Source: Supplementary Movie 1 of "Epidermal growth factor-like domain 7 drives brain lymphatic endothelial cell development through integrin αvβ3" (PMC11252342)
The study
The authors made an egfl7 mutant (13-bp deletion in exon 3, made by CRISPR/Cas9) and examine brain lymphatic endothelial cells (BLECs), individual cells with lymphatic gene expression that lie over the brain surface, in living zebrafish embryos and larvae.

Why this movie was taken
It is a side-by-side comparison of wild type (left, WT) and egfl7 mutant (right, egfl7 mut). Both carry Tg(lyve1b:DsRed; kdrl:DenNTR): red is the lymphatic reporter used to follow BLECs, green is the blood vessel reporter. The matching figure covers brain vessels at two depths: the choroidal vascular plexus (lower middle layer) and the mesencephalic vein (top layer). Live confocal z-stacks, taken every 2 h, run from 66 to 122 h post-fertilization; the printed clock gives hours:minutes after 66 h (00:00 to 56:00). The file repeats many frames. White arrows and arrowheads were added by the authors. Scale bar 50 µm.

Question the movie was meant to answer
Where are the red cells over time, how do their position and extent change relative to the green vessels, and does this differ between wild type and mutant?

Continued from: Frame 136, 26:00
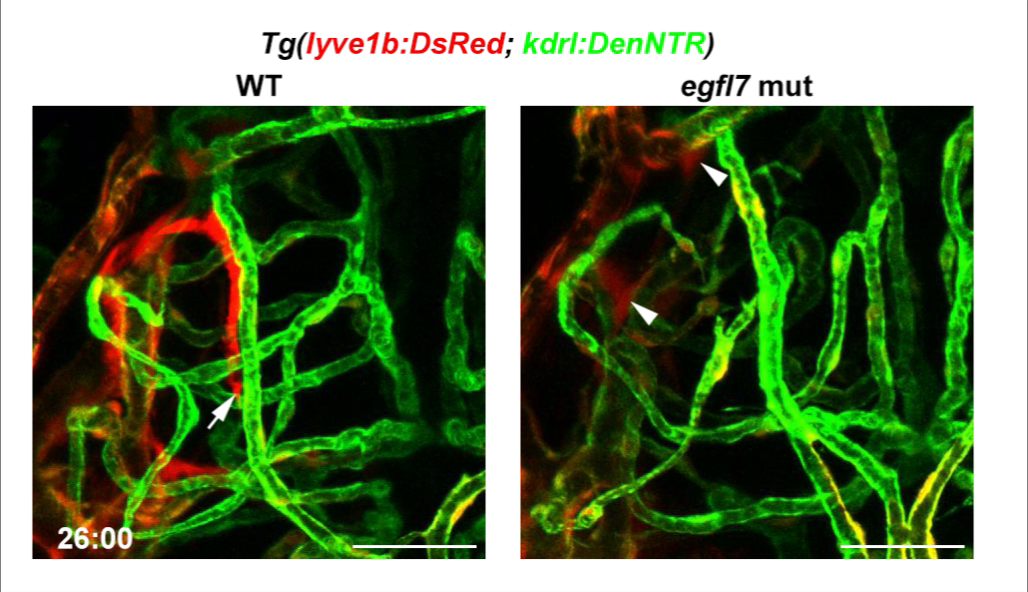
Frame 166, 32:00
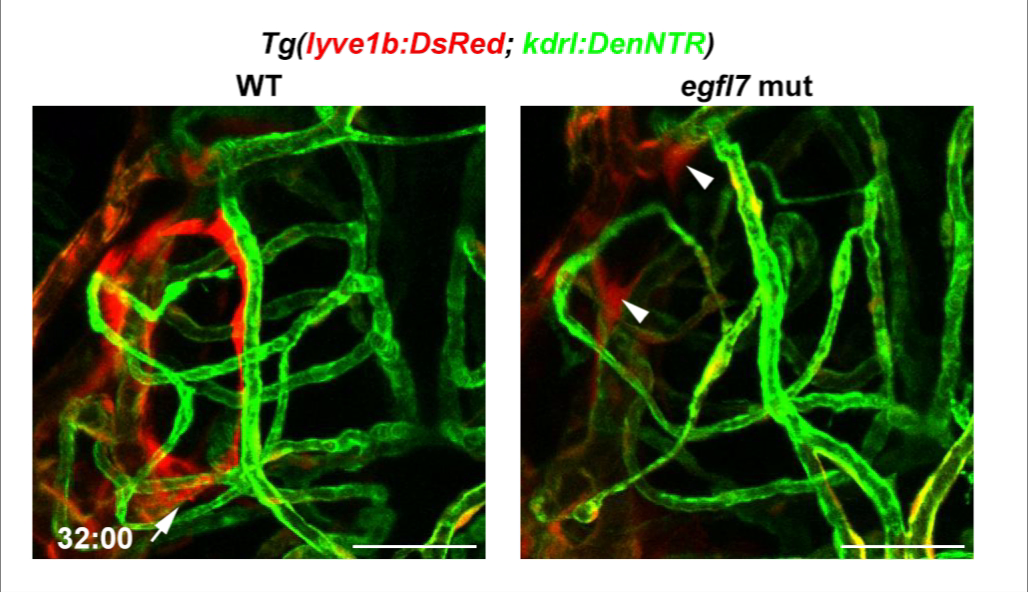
In wild type, the BLECs have run the length of the central vein and now nearly close a loop. The front advanced about 25 µm to the vein's base, where it comes close to the lyve1b-positive band from the lateral side. That band has become brighter and broader at the arrow, supporting the suspected second route. An elongated, kdrl-poor lyve1b body beside the upper lateral vessel has brightened too, filling in the loop's lateral side. The two populations probably converge at the vein junction, but the lower vein stretch is thin and part of the band also carries kdrl, so contact is unproven and venous wall may contribute.

In the mutant, both lyve1b patches are brighter and more cell-like, favouring real BLECs, yet neither has extended along the vein. The deficit now looks mainly like failed or delayed spread.

Mutant endothelium keeps reconnecting: one arm of the forked sprout ends at the central vein's edge in projection, so fusion is possible but unproven, and its other arm meets a second sprout that has descended from the arching lateral vessel. The older lateral sprout's bridge to the vein has nearly vanished, probably regressing. An upper spiky process has become a thin bridge to the medial vessel. In wild type, a blunt sprout has extended toward the central vein.

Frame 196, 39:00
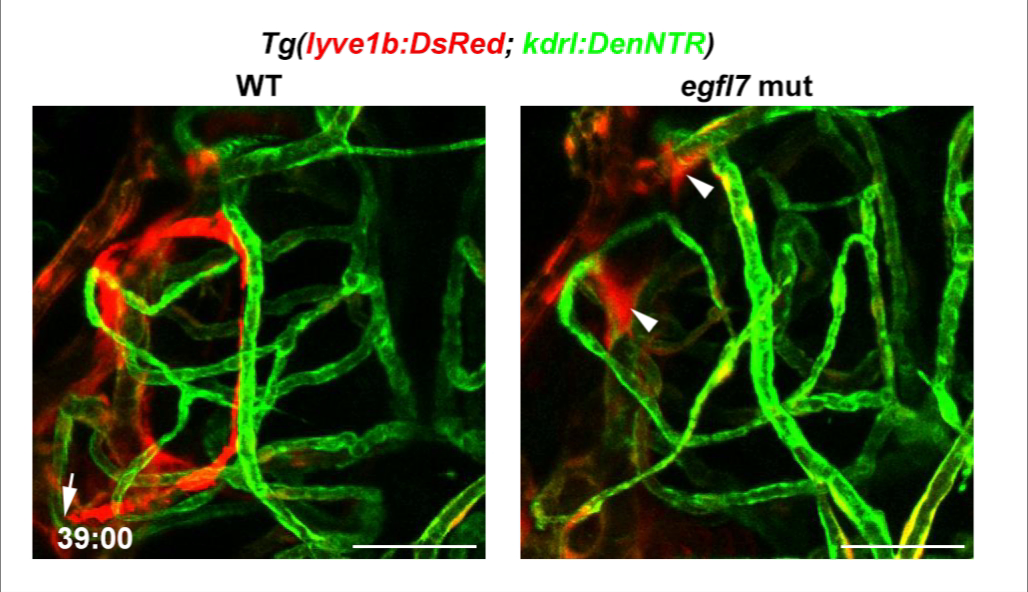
In wild type, the BLECs have closed their loop and are spreading outward again. The lyve1b-positive band down the central vein now curves at its base into the lower band, with little kdrl signal at the bend, which strengthens the convergence reading, although fusion of separate cells cannot be resolved. The lower band has also become brighter and sharper and extends laterally to the arrow, about 45 µm beyond the previous mark, with the whole gain made in the first 4 h and none after. BLECs probably use the transverse vessels as tracks here too, but migration and rising reporter in cells already there could both contribute. The separate patch beside the vein's upper end has brightened without moving down the vein.

In the mutant, both lyve1b patches are brighter, and the lower is a broad, tapering cell-like shape whose edge has barely advanced. The upper one carries a short pointed process and an arm toward the central vein's upper end, partly over a small kdrl-positive vessel, but does not turn down the vein. The deficit remains one of spread.

The mutant's forked sprout now crosses the central vein and ends in a spiky free tip beyond it. A lower vein branch has narrowed, possibly pruning, while a new spiky sprout appears medially.

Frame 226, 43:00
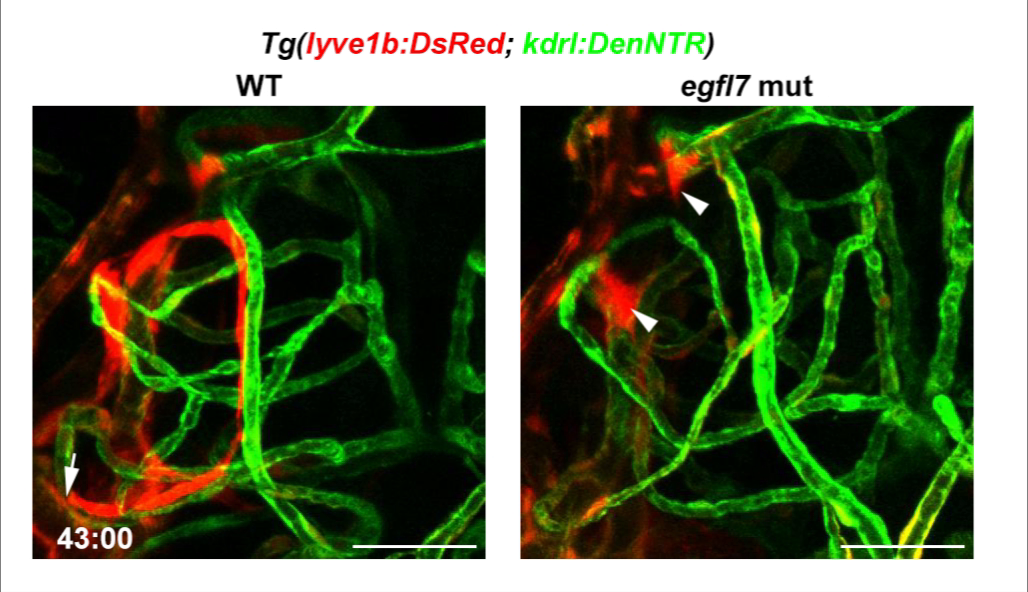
The wild-type BLECs probe before committing on the lateral side of their loop. The lyve1b-positive front first drew back about 20 µm along the lower transverse vessels, then regained its position by 43 h as a smoother, fuller band that now turns upward at the arrow with the vessel bend. Net gain is small, but this retraction and re-extension resembles the earlier behaviour on the central vein and shows that the front is moving, so rising reporter alone cannot explain its growth. Some lyve1b signal stayed lateral of the retracted front, so part of the change could be a break between cells. The rest of the loop remains continuous.

In the mutant, the upper patch is sharper and brighter, and it keeps its short pointed process at the arrowhead with little change in reach. Those BLECs can therefore hold a protrusion, but they do not yet track the vein; the lower patch brightens without advancing.

Mutant vessels still remodel: the sprout's bulging cell body has reached the central vein while its free tip has shortened and lost its spikes. A wild-type cross-link beside the central vein looks pinched, possibly early pruning.

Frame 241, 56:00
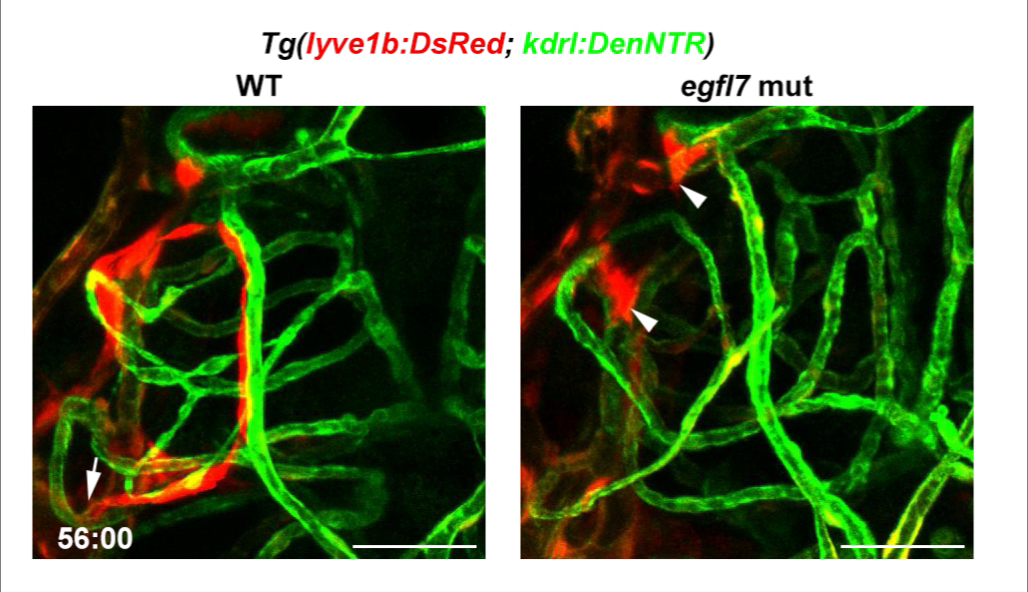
The wild-type BLECs have stopped expanding and are redistributing within the loop they built. Over these 13 h the upper arch thins to a spindle with tapered ends, nearly separated from the lyve1b-positive band on the central vein. This favours a chain of several cells over one greatly stretched cell, and would fit BLECs resolving into individual cells, although a dim bridge could persist. The lower band thickens near the vein's base, while its lateral end thins and draws back about 10 µm to the arrow. The area showing lyve1b without kdrl shrinks by about a quarter. In other zebrafish work, BLECs form a loop over the tectum and cease to be motile by 5 days (PMC8067019), which would fit this halt. The patch beside the vein's upper end has rounded up.

In the mutant, both BLEC patches stay bright and compact. The lower remains lateral; the upper ends within about 5–10 µm of the central vein's upper end, yet neither runs along the vein by 122 h. Simple delay looks less likely than failed spread, in this one fish.

Blood vessels are refining: a wild-type upper cross-link narrows to a thread and a short lower one loses its open lumen, probably pruning. The mutant network remains tubular and connected, with its crossing vessel smoother.

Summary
Brain lymphatic endothelial cells (BLECs) leave lateral vessels and spread over the brain using blood vessels as tracks; in other zebrafish work they sprout from the choroidal vascular plexus at about 56 h and follow the mesencephalic vein (PMC5457137). In wild type, a faint lyve1b-positive patch at 66 h sent a fine strand toward the central, probably mesencephalic, vein (02:00) that drew back (05:00). A firmer kdrl-poor process reached the vein (08:00–11:00), advanced along it (17:00), pulled back (20:00), then a thick body followed (23:00–26:00). By 29:00–32:00 the BLECs neared the vein's base, where a second lateral band approached, and by 36:00–39:00 the two formed an apparent loop. Thereafter expansion nearly stopped and the upper arch thinned into a spindle (56:00).

In the mutant, a very faint strand lay between the lateral vessels and the vein by 08:00, was clearest at 17:00, and then shortened toward the vein's upper end (20:00–23:00). Two patches brightened from 26:00, one there and one lateral, but neither ran along the vein through 122 h. Blood vessels kept sprouting, connecting and refining in both fish, although some apparent mutant contacts did not last.

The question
The movie answers partly: clearly for these two fish, not for genotype in general. Wild-type BLECs begin laterally (00:00–05:00), reach and follow the central vein (17:00, 26:00), and finish as a loop along vein and transverse vessels (56:00). Mutant BLECs appear later and dimmer (17:00), become two compact patches (26:00), and at 56:00 one is still lateral and the other sits beside the vein's upper end without extending down it. The mutant area showing lyve1b without kdrl is about 40% of wild type at 43:00 and about half at 56:00, a rough figure because it can include vessel wall and brightness may differ between fish. Reduced spread is clearer than reduced formation; cell number cannot be counted without nuclei. Projection hides depth, and with one fish per genotype and no rescue, causation by Egfl7 loss remains unproven here.

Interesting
1. Wild-type fronts extend, retract, then refill (02:00–08:00; 17:00–23:00; 39:00–43:00). The mutant strand also extends and retracts, but its signal gathers at the vein's upper end and no later advance follows. Egfl7 may help BLECs commit after probing. Moderately sure of the wild-type cycle, unsure of the mutant contrast. Test with five-minute imaging of BLEC actin and nuclei, plus Egfl7 rescue.

2. Mutant lyve1b signal becomes bright while the patches barely move, suggesting lymphatic identity and migration can separate. Moderately sure. However, a wild-type patch beside the upper vein appears at 26:00, brightens by 39:00 and rounds up by 56:00 without travelling, so the mutant's upper patch may be a normally stationary population. The lower patch is then the better evidence for failed spread. Test by photoconversion tracing, Prox1 staining and tracer uptake.

3. Wild-type BLECs follow the central vein's lateral edge without visibly spreading along its medial edge, suggesting localised matrix or guidance, or simply arrival from that side. Fairly sure of the pattern, unsure of the cause. Test by mapping Egfl7 and Vegfc around the vein, then ablating vein segments or supplying Vegfc medially.

